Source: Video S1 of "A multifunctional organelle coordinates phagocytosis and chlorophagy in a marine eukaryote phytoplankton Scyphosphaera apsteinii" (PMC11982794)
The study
The authors use live imaging, fluorescent prey particles, flow cytometry and electron microscopy to ask how this photosynthetic, calcifying single-celled alga obtains and processes nutrients. The diploid cells studied have no flagella and normally sit inside a shell (coccosphere) of calcite plates called coccoliths.

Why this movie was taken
Cells were decalcified (coccoliths removed) to follow the progression of calcification, and the naked cells were filmed in a coverslip dish. It is part of the first, descriptive observations, made before the feeding experiments. Monochrome phase contrast time lapse, single panel, no fluorescent marker, so brightness is optical contrast only. The cultures are not axenic; the paper says bacteria and particulate matter are present on the coverslip. The whole movie represents about 2 h; the frame interval is not stated (779 frames in the file). No clock or scale bar is visible in the frames supplied.

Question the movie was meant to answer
What does a cell without its coccosphere do on the coverslip over about 2 h, in shape, position and relation to its surroundings?

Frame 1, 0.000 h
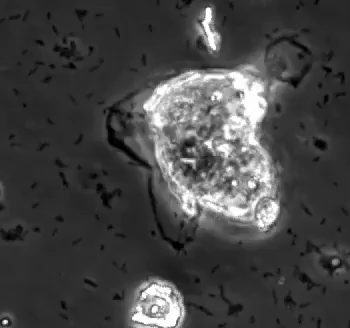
The large cell at the centre is a diploid *Scyphosphaera apsteinii* stripped of its calcite plates, so its plasma membrane and any remaining organic coat can meet the coverslip directly. Coccolithophores normally build each coccolith inside a Golgi-derived vesicle and secrete it to the surface, where the interlocking shell encloses the cell. With no flagella, this stage would be expected to be a rounded, passively drifting cell that photosynthesises with its plastids. The film asks what such a cell does before its shell is rebuilt.

The cell is already far from a sphere. Its thick body, packed with granules, vesicles and probably plastids, is lobed and angular, and on one flank it continues into thin, phase-dark sheets with sharp, pointed margins. Low optical thickness and taut, concave edges suggest membrane spread on the glass and held at a few adhesion points, like a lamellipodium or pseudopod, though a shed organic covering could look similar. Rod-shaped phase-dark bacteria and small particles lie scattered around it, including near these margins. A small oval body with a sharp outline and a patterned interior sits against the opposite end: a bleb, a vesicle, a separate cell or a leftover coccolith plate. Another compact, rounded cell lies nearby. One frame cannot show whether the sheets move or whether anything is being taken in.

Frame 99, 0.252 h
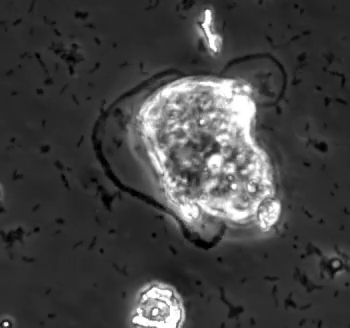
The naked cell is actively extending, withdrawing and rebuilding thin pseudopods while its thick body stays almost in place. This rules out a shed organic covering as the explanation for the sheets. The separate-looking outline beside its upper shoulder is another pseudopod: it rounds out on a narrow connection, collapses into a star with fine radiating strands, shrinks to a stub, then spreads again within about 2.5 minutes. The strands resemble the retraction fibres other crawling cells leave where membrane still adheres.

On the broad flank, the angular sheets merge behind one continuous margin. The lower part withdraws to a small knob and later re-extends, while the upper part spreads into a wide, smooth arc. Local actin assembly and contraction probably drive these cycles, perhaps with cytoplasmic pressure, though neither is labelled. Granules also rearrange inside the body. The lobes sweep over ground carrying bacteria, but no particle can be followed into the cell.

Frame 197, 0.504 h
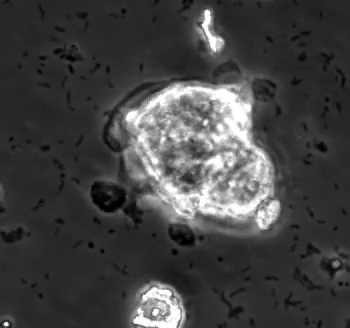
The cell completes a slow-spread, fast-retract cycle, and the retraction breaks its large sheet into separate pieces. Until about 0.38 h the flank pseudopod advances into a wide, angular sheet, its far corner passing over a clump of bacteria that had lain just outside the margin. By 0.42 h the lower margin has parted. By 0.46 h most of the sheet has drawn back toward the body, leaving a closed lobe with a thick, phase-dark rim around the clump, which contracts to a compact dark mass by 0.50 h. The shoulder pseudopod also enlarges, then reduces to two small remnants.

Most of the sheet probably recoils as tension overcomes adhesion, while firmly stuck regions condense. Fine strands still join the dark flank lobe to the body and to the remaining upper sheet, so it has probably not pinched off; for the smaller remnants no link is clear. The flank lobe covers the clump, but uptake is not shown. The thick body moves little while its granules rearrange; the small body at its end persists, only slightly narrower, so a transient bleb is unlikely.

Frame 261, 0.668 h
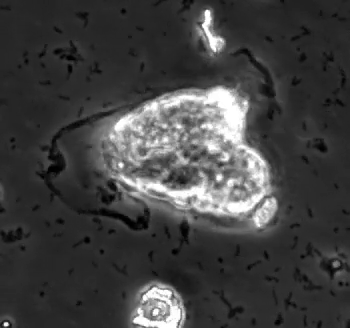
The cell rebuilds its flank sheet and then shifts its thick body into it, so spreading now leads to displacement of cytoplasm. The dark lobe left by the last retraction swells from about 0.52 h and fuses its margin with the upper sheet by 0.56 h, so it had stayed part of the cell. As it opens, the clump of bacteria it had covered becomes distinct again at the same place and with a similar outline: that lobe covered the clump without carrying it away. The combined sheet keeps advancing over ground with bacteria, while the smaller lobe below shrinks to a stub.

At the shoulder, the two remnants give way to one broad, rounded pseudopod between 0.56 and 0.64 h, with dark material left beneath it where one remnant had condensed. By 0.67 h only part of its outer rim remains distinct, suggesting rapid collapse or thinning. From about 0.64 h the body tapers and bulges toward the flank sheet, with granules filling its new front. Contraction elsewhere could be pushing cytoplasm forward, or the adherent sheet could be pulling it. A dark knot on the outer margin may be gathered bacteria or folded membrane; uptake remains unproven.

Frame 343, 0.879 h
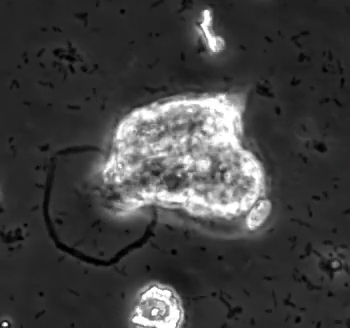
The cell retracts its whole flank sheet and rebuilds it in a different shape from the same place. The sheet folds inward from 0.70 h, and by 0.77 h it has condensed into a dense knot against the body, with strands still reaching out to probable adhesion sites. The knot forms over the bacterial clump the sheet had covered, and the clump can no longer be told apart within it. A rounded lobe then opens from the knot, and by 0.88 h it is a wide pseudopod with a thick, phase-dark rim. Regrowth takes about as long as collapse, so the earlier "slow-spread, fast-retract" pattern is not a rule. Withdrawn membrane and cytoskeleton are probably reused.

The body briefly tapers toward the knot, then its flank blunts again, so its earlier shift has not become sustained crawling. Dark granular material stays at the new lobe's base, at the body edge and close to where the clump lay. It could be the bacteria, cytoplasm or folded membrane; other particles remain plainly visible under the lobe, so uptake is possible here but not shown.

The shoulder pseudopod also collapses, then puts out a small pointed sheet. It leaves a dark clump on the glass where an earlier remnant of it had condensed, so that material, bacteria or membrane, was not carried in.

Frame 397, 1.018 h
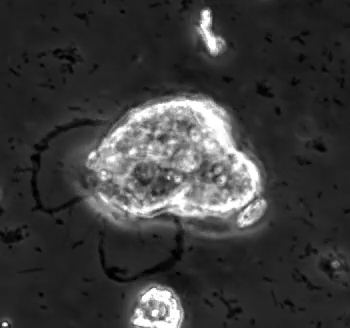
The cell replaces one large pseudopod with two smaller ones, and the new lobes form before the old sheet has fully withdrawn. The flank sheet's rim buckles and its sides draw in from 0.90 h. By 0.97 h the sheet is a collapsing star with strands to its last probable adhesion sites, while rounded lobes open on either side. Both enlarge by 1.02 h with thick, phase-dark rims, as the old sheet disappears between them. Protrusion is therefore controlled locally, probably by separate zones of actin assembly, and membrane from the failing sheet may feed its neighbours.

The shoulder pseudopod withdraws and is not replaced. That corner rounds off as the body tapers toward the active flank, and the small body follows the slightly retreating opposite end, so it is probably attached. It is now a narrow, rimmed ellipse about as long as before, as a stiff plate turning toward its edge would look.

One knot on the upper rim coincides with a clump already on the glass, supporting contact with particles. By 1.00 h the body's thick edge has advanced over the dark material left at the old sheet's base; the bacteria that lay there were either overrun or taken in. Deeper inside, a dark region that was already present becomes sharply bounded, perhaps a vacuole; its contents cannot be identified, and nothing is seen passing into it.

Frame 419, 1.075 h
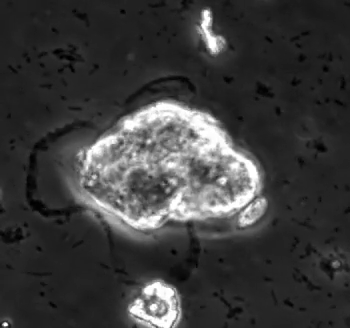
The cell now extends its lower pseudopod as far as the small, compact neighbouring cell and probably touches it. The lobe widens and flattens along its leading edge from 1.03 h. By 1.06 h the rim nearest the neighbour is no longer distinct, while one side stays thick and ends in a dark patch close to it. Between 1.06 and 1.08 h the neighbour, until then unchanged, shifts slightly toward the large cell and becomes angular. That timing suggests adhesion and pulling, although the neighbour could be moving or turning on its own. Engulfment is not shown.

The cell also opens a new pseudopod on its upper side, faint at 1.05 h and clear within about a minute, so protrusion there had only paused. The flank lobe's rim thickens and passes beyond the clump it had met, leaving it visible beneath the lobe. The thick body bulges toward both older lobes. The possible vacuole loses its sharp outline within a broader dark area, so that identification is weaker.

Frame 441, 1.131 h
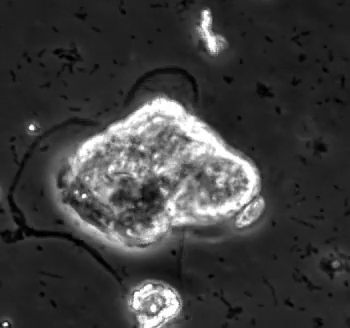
The cell joins its flank and lower pseudopods behind one continuous margin, then pours thick cytoplasm toward them. The gap between the lobes closes from about 1.09 h. The united rim comes to a sharp corner at a clump on the glass by 1.12 h, probably a local adhesion point. The granular body meanwhile spreads outward and downward, while its opposite end, with the attached round body, barely moves. This is polarised spreading rather than whole-cell crawling; a deepening cleft between the two parts of the body could reflect local contraction.

The lower pseudopod sends its far side down beside the small neighbour by 1.10–1.11 h. That side then thins to a line, so any embrace was partial and brief. The neighbour rounds, then deforms again, consistent with contact or its own shape change.

The upper pseudopod grows slowly, then opens into a dome after 1.11 h. A bright particle arrives beside the flank rim from outside, but neither adhesion nor uptake is shown.

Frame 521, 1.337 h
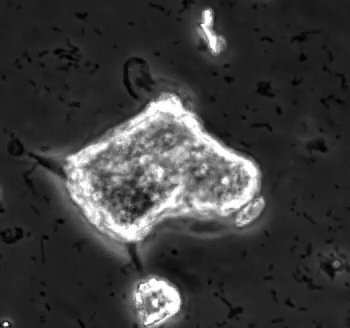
The cell turns from spreading to contraction, retracting its pseudopods and pulling back the cytoplasm it had sent toward the small neighbour. Granular cytoplasm keeps flowing outward until about 1.20 h, its front dark and probably thin, while the joined margin breaks into separate lobes. By 1.23 h this front has narrowed to a point bearing a small lobe beside the neighbour. The lobe condenses to a dark knot by 1.27 h, then to a short stalk as the body edge withdraws roughly to where it began.

The flank lobe partly reopens before collapsing, by 1.30 h, into strands that still reach probable adhesion sites. The upper pseudopod spreads longest, then shrinks to a loop. Actomyosin contraction is a plausible cause; the brighter, taut body edge suggests thickening as cytoplasm returns.

The neighbour stays outside, nearly in place, so the contact does not end in engulfment. The clump at the former rim corner remains on the glass, and the bright particle leaves view outside the cell, so neither was captured.

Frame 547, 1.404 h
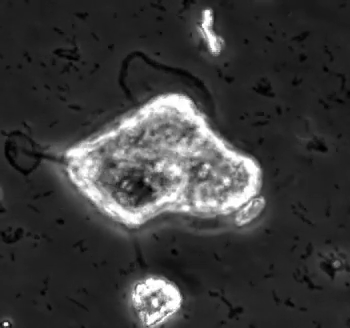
The cell rebuilds two pseudopods while its lower side keeps contracting, so the previous contraction was not a whole-cell shutdown. On the upper side, the loop and a fainter arc beside it join behind one dark rim by about 1.37 h, making a broad arch that then barely advances. On the flank, the small knob opens steadily into a rounded lobe, while the stalk linking it to the body stays narrow. A pseudopod can thus regrow from its far end, probably by local actin assembly, with membrane unfolding there or supplied through the stalk.

The lower corner of the body continues to withdraw, most clearly after 1.38 h, and the cleft becomes shallower. The stalk toward the small neighbour thins to a faint strand, like a stretched retraction fibre, and the neighbour remains outside.

Inside, the dark region becomes smaller and sharper, with bright granules beside it. A vacuole is possible, but crowding as cytoplasm returns could produce the same contrast.

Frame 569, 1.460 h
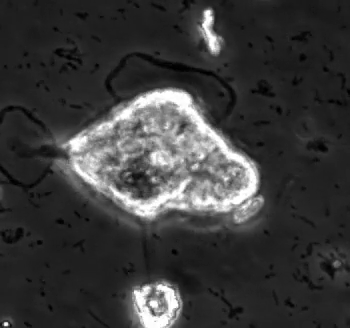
The cell moves back into spreading, enlarging both pseudopods while withdrawal of its lower corner slows and nearly stops after about 1.42 h. The flank lobe opens steadily into a wide sheet whose outer edge leaves the field. Its inner margin also spreads back to the body, so the former stalk becomes a dark, tapering core inside the lobe. That core may be a channel or cytoskeletal bundle carrying cytoplasm and membrane outward, or a fold of membrane; no flow is resolved.

The upper arch widens sideways along the body, especially at its far end after 1.44 h, while its crest stays nearly still. Protrusion is therefore favoured at its sides, with the crest perhaps held by adhesion or tension. Bacteria lie close to the rim, but none is seen entering.

The faint strand persists and shifts with the lower corner. The neighbour keeps changing outline with no matching change in the strand, which favours its own turning or shape change over pulling. Inside, the dark region loses its sharp edge again, further weakening the vacuole reading.

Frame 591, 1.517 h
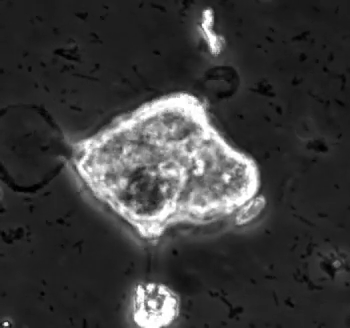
The cell drops most of its upper pseudopod while pushing cytoplasm back toward the small neighbour, so contraction and protrusion again run side by side. The upper arch holds its form until about 1.49 h. Most of it then collapses within roughly 40 seconds, leaving short streaks on the glass, probably retraction fibres. Its far end survives and by 1.52 h has condensed into a thick-rimmed, ring-like lobe. No clear link to the body is visible, though a thin one may remain. The particle at the former crest stays outside, so this withdrawal did not collect it.

At the lower corner, withdrawal reverses: a blunt, bright tip advances from about 1.50 h along the persistent strand, which had already become broader and double-edged. The strand may therefore be a live tether guiding regrowth rather than a passive fibre. The timing fits pressure or membrane released by the collapse, but local actin assembly could also explain it.

The flank lobe persists as its core shortens and the adjoining body corner retreats. Inside, the cleft line extends around the dark region, perhaps a deepening fold.

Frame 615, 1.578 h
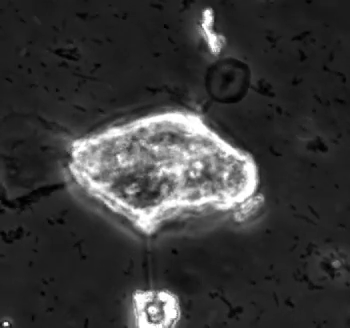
The cell regrows its upper pseudopod from a detached-looking tip while its body contracts and the flank sheet fails. The ring-like lobe first condenses into a compact dark ball by 1.54 h. A knotted stalk now links it to the body's shoulder, so it had probably not pinched off. From there it reopens steadily into a thick-rimmed disc with a dark centre, perhaps folded membrane or the stalk's cytoskeleton. A particle is possible, but none was seen entering.

On the flank, the sheet's upper rim fades while its lower margin thickens into a dark band, suggesting uneven release of adhesion and tension.

The lower tip advances until about 1.54 h, then draws back to a sharp point, so tether-guided regrowth was brief. The tether lengthens as two fine lines toward the neighbour, which becomes squarer without moving closer. The body's upper edge sinks inward, probably through cortical contraction. The internal cleft fades, so it was more likely a temporary fold or organelle boundary than a deepening division.

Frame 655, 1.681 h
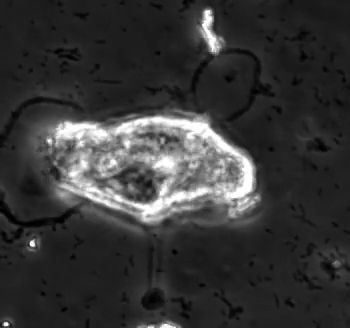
The cell turns its failing flank sheet back into a growing pseudopod and sends body cytoplasm into it. The sheet draws toward a dark knot at 1.60 h, but a continuous lobe surrounds that knot by 1.61 h and keeps widening. The body then elongates into its base. Granules fill the front, which loses its bright edge after about 1.65 h, probably as it flattens, while the opposite end follows only slightly. A free bright particle drifts past beside this lobe without sticking.

The upper disc narrows until about 1.63 h, then spreads quickly into a thin lobe. The lobe reaches the elongated bright particle that has lain fixed beyond the shoulder since the start, and the dark clump left there by the old shoulder pseudopod. Its dark centre shrinks to a spot that hardly moves, suggesting an adhesion point or something on the glass; uptake is not shown.

The small neighbour moves away from 1.61 h, so the tether was not reeling it in. A dark bulb then enlarges at the tether's far end, probably local regrowth, while the body's lower corner withdraws slightly. The internal cleft returns by 1.66 h, so its earlier fading was not permanent.

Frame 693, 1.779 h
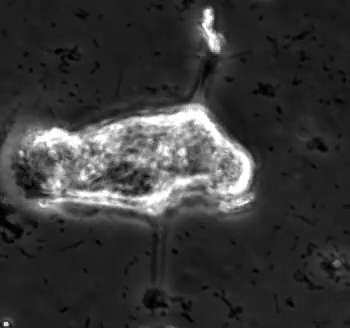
The cell pours its granular body further into the flank lobe while collapsing its upper pseudopod into a stalk that runs up to the bright particle. The body front advances steadily as the lobe's thin rim draws in and condenses into dark knots. The opposite end barely follows, so this is still mostly stretching rather than crawling.

The upper lobe thickens on one side by 1.715 h, then its remaining margin folds in between about 1.73 and 1.76 h. As it narrows, the body's shoulder rises to a point at the stalk's base. Tension between cell and particle would explain this; the particle hardly moves, so it may be anchored. Uptake is not shown. The former central spot stays on the glass after the lobe leaves, so it was not captured cargo.

The tether and its bulb persist while the neighbour leaves view, favouring attachment to the glass. Inside, an oblong, bright-edged structure beside the dark region is clearest around 1.75 h; it could be a forming coccolith, but other inclusions would look similar.

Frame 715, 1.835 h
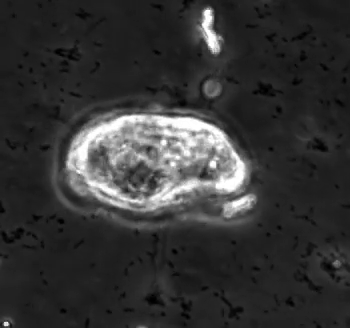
The cell gives up its stretched shape and contracts into a smooth, bean-shaped body, the most complete withdrawal so far. Its flank front narrows until about 1.81 h, then recoils within roughly 40 seconds and rounds off while the opposite end barely moves. Loss of adhesion at the tip, with cortical actomyosin contraction behind it, would explain the sudden step; the brighter rim fits a thickening body.

The upper stalk opens into a loop from 1.80 h and swells into a small sphere as its link to the body fades, so this remnant has probably pinched off or hangs on an unresolved thread. The shoulder flattens as that tension is lost, and the bright particle stays outside. The lower bulb shrinks by 1.81 h, leaving a dark clump on the glass, while its tether almost disappears.

The oblong inclusion cannot be followed past about 1.80 h, weakening the coccolith reading. The faint outline around the cell could be a thin skirt or coat, or just a phase fringe.

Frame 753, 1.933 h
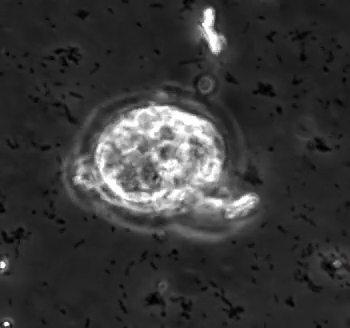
The cell completes its withdrawal, rounding from a bean into a compact, nearly spherical body with no broad pseudopod. Both ends draw in by similar amounts, and the last step after 1.918 h is abrupt. Global cortical contraction with loss of adhesion would explain this, though injury or stress could also round a cell. Many round inclusions become distinct inside, probably vacuoles or plastids crowded into a thicker body; a focus change may add to this. At the former flank front a small granular bleb swells out by about 1.89 h, where internal pressure may have lifted membrane off a weak cortex.

The faint outline does not follow the shrinking body: the gap widens at both ends. It is therefore more likely a thin membrane skirt or organic coat than just a phase fringe.

The small body that has ridden on the end opposite the flank now lies nearly edge-on as a bright, thick rod. It stays put as the cell draws away, with a bright bridge still joining them, so it remains attached or held in the coat. A dark clump is exposed on the glass where that end of the cell lay, so this material also stayed outside.

The tether fades, and two small rings appear along its line from 1.90 h, probably vesicles from a broken membrane tube. The upper sphere remains separate.

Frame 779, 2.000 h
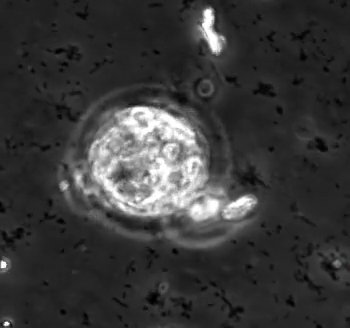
The cell stays contracted and finishes the film as a rounder, more upright body with no new pseudopod. The end opposite the old flank keeps drawing in, by a further seventh or so of the cell's final width, while the flank side bulges slightly outward and the small bleb there thins to a crescent. Cortical tension rounding the body would explain this, with the bleb perhaps being drawn back in. Inclusions still rearrange and one ring becomes sharp late, so the cell is probably alive and not simply burst, although stress remains possible.

The bright bridge between the cell and the edge-on, plate-like body condenses by about 1.956 h into a compact, two-lobed mass beside that body, then changes little. It could be a retracted membrane remnant or expelled material; neither egestion nor uptake is shown.

The outline above the withdrawing end now shifts inward with the body, so the case against a phase fringe is weaker there. The lower arc still surrounds the bright mass and the plate-like body, better fitting a skirt or coat.

Across two hours, the naked cell repeatedly extended pseudopods and contacted particles with little net crawling and no traceable ingestion, although one bacterial clump it covered was never exposed again.

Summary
The decalcified *Scyphosphaera* cell lacks flagella but works the glass with thin pseudopods that spread, adhere, fail and regrow. Local actin assembly and cortical contraction probably drive this, though neither is labelled. Angular sheets are present from the start. The flank sheet spreads until 0.38 h, partly recoils by 0.46 h, collapses by 0.77 h and reopens by 0.88 h. Lobes then form and fail independently: from 1.03 to 1.20 h, they merge and draw in granular cytoplasm, and by 1.30 h contraction dominates. Pseudopods rebuild by 1.40 h, partly from remnants on thin stalks. The body pours into a new flank lobe at 1.65–1.78 h, recoils by 1.835 h and is rounded, without broad pseudopods, from 1.93 h, with a small bleb at the former front.

Measured against fixed particles, the body ended about half its final width toward the flank, a modest net shift.

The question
The movie answers this clearly for shape, mostly for position and only partly for surroundings. The cell is an active, amoeboid shape-changer: compare 0.000, 0.879, 1.404, 1.681 and 2.000 h. It explores mainly by extending pseudopods, shifting modestly rather than crawling steadily. Its lobes pass over bacteria and reach particles, clumps and possibly the small neighbour (1.08–1.11 h). Most particles that could be followed stayed outside, including the bright particle met at 1.68 h, and the neighbour moved away. The best candidate for uptake is one bacterial clump beside the flank. A lobe covered it by 0.50 h, and it reappeared in the same place by 0.56 h. It was then lost in the knot at 0.77 h, the body covered the site by 1.00 h, and that ground was never exposed again. The authors describe the cell as appearing to ingest bacteria; these frames fit uptake or simple overrunning equally well. A companion movie shows a calcified cell extending thin processes between its plates, so shell loss is not needed for protrusion itself. Whether it allows the broad sheets, one cell cannot show.

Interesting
1. The body attached opposite the flank is a broad oval at 0 h, a rimmed ellipse by 1.02 h and nearly edge-on by 1.84 h. Its length stays roughly constant at about a quarter of the final cell diameter, as expected of a stiff plate tilting. It could be a coccolith, leftover or newly secreted, held in the faint outer coat; this species makes plate-like as well as barrel-shaped coccoliths (PMC11290244). Confidence is moderate. Crossed polarisers and a calcein pulse would test for calcite and new growth.

2. Pseudopods often appear as a dark rim around clear ground, and some regrow from a distal knot (1.40, 1.54–1.68 h). The rim may be an actin-rich or thickened edge of a very thin sheet, able to assemble locally. Regrowth is well supported, the mechanism uncertain. Membrane dye, interference reflection, an actin probe and actin inhibitors would help.

3. Late rounding could be a resting phase, preparation for division or calcification, or light stress. The change is clear, its cause unknown. Longer filming at lower light, with viability and DNA dyes, could separate these.

